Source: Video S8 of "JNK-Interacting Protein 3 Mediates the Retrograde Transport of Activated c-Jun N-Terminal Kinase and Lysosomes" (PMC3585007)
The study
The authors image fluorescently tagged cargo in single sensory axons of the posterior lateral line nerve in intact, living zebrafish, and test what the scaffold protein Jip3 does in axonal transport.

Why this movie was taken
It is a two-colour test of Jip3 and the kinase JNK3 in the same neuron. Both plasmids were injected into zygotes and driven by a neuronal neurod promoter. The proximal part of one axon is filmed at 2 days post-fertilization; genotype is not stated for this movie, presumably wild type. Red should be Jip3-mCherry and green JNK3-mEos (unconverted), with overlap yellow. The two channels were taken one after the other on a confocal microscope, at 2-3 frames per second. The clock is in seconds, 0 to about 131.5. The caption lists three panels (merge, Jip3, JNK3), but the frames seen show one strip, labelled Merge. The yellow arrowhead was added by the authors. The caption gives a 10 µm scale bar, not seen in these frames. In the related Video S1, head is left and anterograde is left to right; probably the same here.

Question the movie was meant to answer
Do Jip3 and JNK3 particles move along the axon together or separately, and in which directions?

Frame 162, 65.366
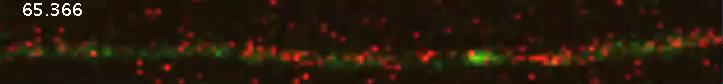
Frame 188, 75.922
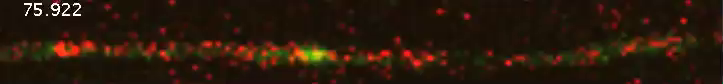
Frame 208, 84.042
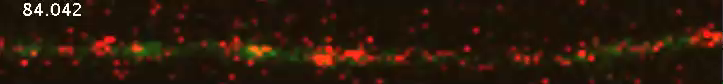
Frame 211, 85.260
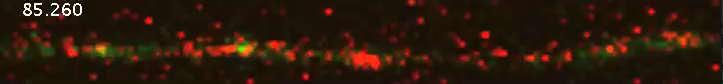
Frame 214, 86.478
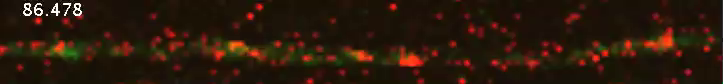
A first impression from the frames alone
Paired inward carriers move slowly while in contact, then separate with one running fast. Seen: the two large JNK3 carriers appear as one body at about 65-67 s and again at about 76-79 s. In both episodes the joined body creeps inward at roughly a quarter of the speed the leader shows just after separating (about 67-71 s and 80-86 s). In both, one carrier leaves fast while the other stays slower. Known: late endosomes and lysosomes can make brief contacts. Inference: contact may couple the two carriers mechanically (tether, shared track, or a queue behind a slow one), with separation freeing the faster one. Repetition in one pair makes simple overlap less likely, but it is still only one pair, and the first contact lies where other carriers also slow.

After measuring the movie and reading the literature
Axon carrier stops first, then another catches up
Two kinase-carrying particles in one zebrafish axon overlapped twice and moved slowly while together, but both times the front one had already stopped 4–6 seconds before the other reached it, so contact did not cause its stop, although the rear one may have been held up behind it.

What is lacking comes first. There are only two encounters, both in one pair in one axon, and membrane contact cannot be seen. The test for a shared slow place came out mostly against it (3 of 9 passages slowed).

The sighting is real. Two retrograde JNK3 carriers overlap twice, with added brightness, and resolve again. While joined they move at 6.4 and 8.1 px/s, roughly a quarter of the leader's later runs at 33-36 px/s.

The proposed cause fails for the leader. In 2 of 2 encounters it had stopped 4-6 s before the other carrier arrived, and the joined body was faster than the leader had been alone. Pauses of similar length occur with no JNK3 partner: 21 and 20 frames in these carriers and 42 and 20 in another, against 21 and 14 for the pauses that ended in contact. A Jip3-only neighbour near one of these solo pauses cannot be excluded.

For the follower the first reader may be partly right. In 2 of 2 encounters it lost speed when it reached the leader: from 31 to about 6 px/s, and from 16 to about 0. Both followers had also slowed earlier while well separated, so slowing without contact is usual. In the lysosome movie S10, 3 of 6 passes of a parked lysosome slowed and 3 did not, and the parked ones stayed. That fits a mild, inconsistent delay at parked cargo, which is described in the literature.

In S6 one inward and one outward JNK3 carrier stay close for about 10 s. The large one was about as slow before as during, then jumped as they parted. Close pairing therefore recurs in 1 of 4 movies opened, but a slowing caused by it is not shown.

I commit to independent stop-and-go movement with chance catch-up, about 65%, and a queue behind a parked carrier, about 22%. A tether is about 7%. A restart on arrival (2 of 2 within about 2.6 s, p≈0.08) is about 5%. The timing and speeds are seen; every mechanism is inferred.

The paper uses S8 only for co-transport counts and excludes pauses from its velocity measure. Figures 1, 5, 8 and S2 show other movies' kymographs without discussing encounters. The finding is an ordinary example of known axonal traffic, of low interest.

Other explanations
1. Queue: follower held for a few seconds behind, or while passing, a parked carrier. About 22%. FOR: follower lost speed on contact in 2 of 2; 3 of 6 S10 passes slow near parked lysosomes, all retrograde (10.0 to 7.8, 10.5 to 7.0, 5.0 to 2.5 px/s); slowing at stationary cargo is known. AGAINST: 3 of 6 S10 passes do not slow (7.3 to 9.7, 6.7 to 8.1, 2.5 to 5.6); both followers had also slowed earlier while well separated. It does not explain the leader's stop.
2. Tether or mechanical coupling that slows the joined pair: about 7%. FOR: joined speed about a quarter of the later run in 2 of 2; S6 pair stays close about 10 s. AGAINST: leader slower alone than joined in 2 of 2; S6 large carrier 0.11-0.23 µm/s before and 0.06-0.19 during.
3. Arrival restarts the parked carrier: about 5%. FOR: 2 of 2 within about 1.6-2.6 s. AGAINST: p≈0.08 under random arrival in a pause of about 7 s; 2 parked S10 lysosomes are not released by the measured passes; similar pauses end without a JNK3 partner.
4. Imaging artefact: about 1%. No duplicates, and two carriers behave differently in the same frames. Optical overlap in separate tracks is part of the main explanation, not an artefact.

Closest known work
PMC6823667 (opened at passages), nearest opened: review stating that stationary cargo and actin-rich regions impede moving axonal cargo and stall it, citing Che 2016 and Sood 2018. Same: carriers slowing at parked carriers. Left as new: only that this is seen with two JNK3-positive retrograde carriers in a living fish axon, N = 2.
PMC4695265 (Che 2016, "Cargos slow down when crossing stationary organelles"): not available; known by title and citation only.
PMC10645962 (opened at passages): label-free tracking in cells; traffic jams, head-on collision, tandem cargos. Differs: not axonal JNK3, closely linked pairs.
PMC6890474 (listing only): RNA granules tethered to lysosomes; different cargo.
PMC7873188 (listing only): vesicles pause at microtubule ends.

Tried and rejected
Shared slow place: mostly not upheld. At x≈665, where A parked, B and the red-only carrier passed at 43 and 27 px/s; at 76 the leader passed at 30; at 232 leader and trailer passed at 27 and 19. Slowing was shared by the red-only carrier near 476-485, the first carrier at 76, and the trailer near 295-308 (during overlap). My first draft leaned on this too strongly.
Solo pauses free of red-only neighbours: not established.
Identity through encounter 1 by brightness or red content: indecisive.
Speed in µm/s in S8: no scale bar. 
S9 as replicate: several axons overlap. 
S6: large carrier briefly reversed before contact (-0.21 µm/s) and jumped at 0.94 µm/s as the two separated, which could be read as release; held frames in that file limit it.
S10 retro1 "after" speed failed. Two-peak positions under about 12 px apart are unreliable; centroids used there.
Not possible here: membrane contact, and a rate from many same-direction encounters.

